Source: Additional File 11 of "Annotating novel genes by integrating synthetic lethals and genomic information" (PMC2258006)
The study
The authors combine two budding yeast synthetic lethality screens (query genes arp1 and jnm1, which act in migration of the mitotic spindle) with other genomic data in a statistical model to pick candidate spindle migration genes, then test the candidates by live imaging of deletion strains.

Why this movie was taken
It is one of the single-cell examples from the Kar9 localization assay, in which cells are scored for how the spindle positioning protein Kar9 is distributed between the two sides of the spindle. The cell is a she1Δ (YBL031W deletion) Saccharomyces cerevisiae cell in metaphase. CFP-Tub1 (tubulin, so spindle and astral microtubules) is shown in red and Kar9-YFP in green. Single panel, two channels merged. Each frame is a maximum projection of 5 focal slices 0.4 µm apart; 10 frames, 10 s apart. No clock or scale bar is visible in the frames supplied, and the pixel size is not stated.

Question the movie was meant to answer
Where is Kar9 relative to the spindle and its microtubules in a cell lacking she1, and does this change over time?

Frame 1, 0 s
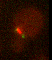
In this budding yeast cell, a short metaphase spindle sits in the mother close to the neck, but it is badly aligned: its axis is turned roughly 50° off the mother-bud axis, so the bud-facing pole points past the neck toward the mother's side. It must still be turned so that one set of chromosomes enters the bud. CFP-Tub1 marks the compact spindle bar, and its faint haze of unassembled tubulin outlines a large mother and a smaller bud.

From other work, Kar9 rides astral microtubule plus ends with the EB1 protein Bim1 and binds the myosin Myo2, which pulls those ends along actin cables into the bud. Kar9 normally loads mostly on one side, the bud-directed (usually older) pole, so only one pole is drawn in. A second pathway uses dynein and dynactin, and later studies identified She1 as a dynein regulator. The experiment asks whether losing She1 disturbs Kar9's asymmetry.

Here Kar9 lies on both sides in similar amounts, the bud side slightly richer at most. One focus sits beyond the bud-facing pole with a gap between them, as expected for Kar9 at an astral plus end, although the connecting microtubule is too faint to see. The other abuts the opposite pole, where CFP-Tub1 overlap makes its Kar9 harder to judge. One frame cannot tell a stable two-sided pattern from a passing one.

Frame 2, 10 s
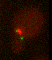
The bud-side Kar9 cluster has advanced toward the neck and now forms one compact focus close to it. Its faint trail toward the pole has gone, perhaps because Kar9 along the microtubule reached the plus end. The spindle shifts only a little in the same direction and keeps its oblique tilt, so the pole has not turned to follow. The Kar9 focus moved much more than the bud-facing pole did, so its microtubule probably swung and perhaps lengthened slightly, through Myo2 transport along actin, plus-end growth or both. The microtubule itself is still not visible.

The other focus persists near the mother-side pole, now distinct beside the bar rather than overlapping it. Kar9 there may sit on a short astral microtubule of that pole, although some of the gap may simply reflect the spindle moving between exposures. Kar9 in this she1Δ cell therefore stays two-sided for at least 10 s, with the bud side now modestly richer.

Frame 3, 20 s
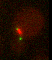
The bud-side astral microtubule is probably pivoting at its spindle pole. Its Kar9 focus sweeps sideways across the neck region and only slightly farther toward the bud, while the pole and the spindle's tilt hardly change. Faint CFP-Tub1 now extends from the pole toward the focus, the first direct hint of the microtubule that earlier notes had to infer, and it places Kar9 at or near the plus end. Myo2 carrying that end along actin could produce such a swing, as could thermal or cytoplasmic motion. With no matching spindle turn, this step shows little sign of effective pulling on the pole.

The weaker Kar9 focus moves from the flank of the mother-side pole to its outer end, while the spindle stays nearly still. Spindle motion between exposures therefore cannot easily explain this shift; a short astral microtubule swinging around that pole could. Kar9 remains two-sided and bud-biased at 20 s, with both foci mobile.

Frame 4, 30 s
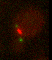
The mother-side pole now appears to hold a longer astral microtubule: its Kar9 focus has moved outward from beside the pole, opening a clear gap of about half the spindle's length. Kar9 is therefore probably at or near a plus end rather than on the pole itself. That is a large step for plus-end growth alone in 10 s. Kar9 may also have been carried along an existing microtubule, or a microtubule that looked short in projection may have swung into the image plane. The microtubule itself is not resolved.

The bud-side Kar9 edges slightly farther toward the neck, and a faint Kar9 trail points back toward its pole, consistent with some Kar9 along the microtubule. The focus spreads and its peak drops, but its total Kar9 signal holds, so Kar9 is being redistributed or defocused rather than lost. The spindle barely moves and, if anything, tilts slightly away from the mother-bud axis, so neither Kar9-bearing end is visibly drawing it into the bud. The mother-side focus dims, by loss, focus or bleaching. Kar9 remains two-sided, with the bud side about twice as rich.

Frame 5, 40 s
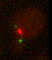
The bud-side Kar9 reaches the bud neck, level with the narrowest part of the cell outline, and draws together into a compact, brighter focus. The spindle turns back slightly toward the mother-bud axis, though it stays more than 40° off it. The turn comes mostly from the mother-side pole swinging inward, while the bud-facing pole stays nearly in place. Myo2 tension on the Kar9-bearing end at the neck could hold that pole like a pivot. The pull itself is not visible, and passive rotation could look the same.

The mother-side Kar9 moves the opposite way from its pole, sideways toward the mother's edge, with a similar gap. Its unresolved astral microtubule has therefore probably swung rather than lengthened much, and this Kar9 is not visibly drawing its pole along. A microtubule pushing on the cortex is possible, but untested here.

The bud-side trail fades as its focus sharpens, consistent with Kar9 gathering at the plus end or with refocusing. The mother-side focus stays faint, leaving Kar9 two-sided but about threefold richer on the bud side.

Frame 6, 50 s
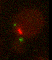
The two Kar9-bearing astral ends change their reach in opposite directions while the spindle stays nearly still. The bud-side Kar9 draws back toward its pole and loosens from a compact focus into a brighter part with a fainter lobe on the pole-facing side. Its microtubule may have shortened or tilted, leaving some Kar9 along its length, or two microtubules may now carry Kar9. Movement during the focal stack could also smear one focus. If a shrinking end were firmly held in the bud, its pole should be drawn toward the neck. It is not, so this retreat shows no effective pull.

The mother-side Kar9 moves farther from its pole along roughly the same line, consistent with microtubule growth or Kar9 moving outward along it, and again the pole does not follow. This focus also brightens, through refocusing or Kar9 gain, so the stronger bud bias at 40 s was short-lived. Kar9 remains two-sided, with the bud side still richer.

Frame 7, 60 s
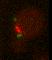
The spindle backs away from the neck in the largest whole-spindle shift so far, sliding along the mother's flank toward the nearby side cortex rather than into the mother's centre. Both poles move together with little change in tilt. The tubulin haze stays in place and the Kar9 foci move by different amounts, so drift cannot explain this. The spindle looks about a fifth longer, perhaps by lying flatter or being stretched, and gives no clear sign of anaphase.

The bud-side Kar9 retreats farther than its pole, narrowing their gap, and now forms two lobes side by side. Two short microtubules each carrying Kar9 become more plausible, although one bent or moving microtubule could look similar. Myo2 is evidently not holding this end at the neck.

The mother-side Kar9 runs ahead of its pole to the very edge of the mother and dims. It travels most of a spindle length in 10 s, but the pole follows and their gap grows only slightly, so this is mainly the spindle and its astral microtubule moving together. A pull from the mother cortex is possible. In other work, she1Δ cells have hyperactive cortical dynein (PMC5584168), making dynein a tempting but untested guess. Kar9 remains two-sided and bud-biased.

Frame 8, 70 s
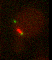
The bud-side astral microtubule has probably shortened sharply, or swung steeply in depth, because its Kar9 now abuts the pole where a gap lay at 60 s. The two lobes are replaced by one smaller focus overlapping CFP-Tub1. If there were two microtubules, one may have lost its Kar9 or they may have converged; a single moving microtubule remains possible. No Kar9 now reaches toward the neck, so this side has little visible means of pulling the spindle in.

The spindle nevertheless shifts back toward the bud, mostly at its mother-side pole, and tilts about 15° further off the mother-bud axis. Its extra length at 60 s is gone, through tipping in depth or recoil from a brief stretch; other work finds that metaphase spindles without She1 deform more easily (PMC5584168). This reversal weakens the idea of a sustained mother-directed dynein pull.

The mother-side Kar9 stays at the mother's edge, well ahead of its pole, and brightens into a compact focus by recruitment or refocusing. It now roughly matches the bud-side focus, so the bud bias built up since 10 s is lost at least momentarily.

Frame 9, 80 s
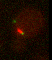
The bud-side Kar9 stays docked at its spindle pole and, with no end reaching toward the neck, still shows no sign of drawing the spindle into the bud. It rounds up into a focus just outside the pole, with less CFP-Tub1 overlap, as expected for Kar9 on a very short astral microtubule or at the pole itself. This persistence makes a brief swing in depth a less likely explanation for the collapse at 70 s. The spindle shifts slightly sideways with its tilt and length little changed, and its Kar9 follows.

The mother-side Kar9 holds nearly the same position at the mother's edge while its pole shifts, so it may be lingering at the cortex, though attachment is unproven. CFP-Tub1 between that pole and its Kar9 does not stand out from the haze, so the long astral microtubule that should carry it is still only inferred. This Kar9 dims and spreads, through loss or defocus. The bud-side focus has the brighter peak again, but the totals on the two sides remain close, so Kar9 is two-sided with little net bias.

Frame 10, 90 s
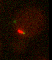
The spindle turns further off the mother-bud axis until it lies almost across it, and its Kar9-bearing "bud-side" pole now points across the mother rather than toward the neck. This Kar9 stays docked and swings with its pole, as expected for Kar9 at the pole or on a very short astral microtubule. The focus dims and shows more CFP-Tub1 overlap. Myo2 is evidently not keeping this pole aimed at the bud; passive rotation or forces on unseen microtubules could explain the turn.

The mother-side Kar9 also fades, so bleaching or focus may contribute to both losses. It barely moves at the mother's edge as its pole shifts slightly, strengthening the guess that it lingers at the cortex, though not that it pulls. Its microtubule remains unproven.

Across 90 s, this she1Δ cell keeps Kar9 on both sides, with a bud bias that peaks at 40 s and then nearly disappears, while the spindle stays short, in the mother and misaligned throughout. One cell cannot show that losing She1 causes this, and other work finds Kar9 on both sides in a sizeable minority of wild-type pre-anaphase cells too (PMC7895971).

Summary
This budding yeast cell must hold its metaphase spindle at the neck and aim it into the bud. From other work, Kar9 at astral microtubule plus ends links them to Myo2, which pulls along actin. Here the spindle lies near the neck but is roughly 50° off the mother-bud axis from the start.

From 0 to 40 s, one Kar9 focus advances from the bud-facing pole to the neck, its farthest point; it never visibly enters the bud. A faint CFP-Tub1 link at 20 s suggests that it rides an astral microtubule. The other focus starts beside the mother-side pole and moves outward by 30 s. The spindle hardly turns.

At 50 s, the bud-side Kar9 retreats and broadens while the mother-side focus extends. At 60 s the spindle backs away from the neck along the mother's flank as the mother-side Kar9 reaches the mother's edge. It shifts partly back at 70 s, when the bud-side Kar9 collapses onto its pole, probably through microtubule shortening. By 90 s, the spindle has turned about 30° farther and lies almost across the mother-bud axis, with Kar9 still docked at that pole. The spindle stays short, apart from a brief extension of about a fifth at 60 s, with no sign of anaphase.

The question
Partly answered. In this she1Δ cell, Kar9 lies on both sides of the spindle in every frame, so the two-sided pattern is clear. In the study's wild-type example movie, the three measured cells keep Kar9 on the bud-side pole alone. The balance and position change here. The sides are similar at 0 s, the bud side becomes about threefold richer at 40 s, and the sides are about equal at 70 s. At 80 and 90 s the bud-facing pole's focus has the brighter peak, but the totals stay close. That Kar9 moves from beyond the pole (0–60 s) to the pole (70–90 s), while the mother-side Kar9 moves outward to the mother's edge (50–90 s). Placement at plus ends is inferred, because astral microtubules are barely visible. Bleaching and focus limit intensity comparisons. One cell cannot establish She1's role: in other work about 40% of wild-type pre-anaphase cells also carry Kar9 at both poles (PMC7895971).

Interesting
1. The spindle turns farther off axis as its bud-side Kar9 reach collapses (70–90 s). This end may have been steadying the spindle. The timing is clear, but causality is uncertain. One cell in the wild-type example also turns its spindle while its Kar9 draws back to the pole, so the link may not depend on She1. Other work ties stable alignment to Kar9 residence in the bud rather than to its asymmetry (PMC7895971), which fits Kar9 stopping at the neck here. Acute actin depolymerization or Myo2 inactivation, with a brighter microtubule marker, would test whether losing the link triggers turning.

2. The mother-side Kar9 stays almost fixed at the mother's edge from 70 to 90 s while its pole shifts slightly. Its microtubule end may be held at the cortex, perhaps by dynein, which is hyperactive without She1 (PMC5584168). The stillness and the position at the edge are fairly clear in projection, but attachment is a guess. Imaging with a cortical marker, and in she1Δ num1Δ or she1Δ dyn1Δ cells, would test this.

3. Bud-side Kar9 retreats as mother-side Kar9 extends (50–70 s). The sides may compete for Kar9 or plus-end factors, or simply fluctuate independently; confidence is low. Faster volumetric imaging of many wild-type and she1Δ cells could measure correlated lengths, and photobleaching one focus could test exchange.

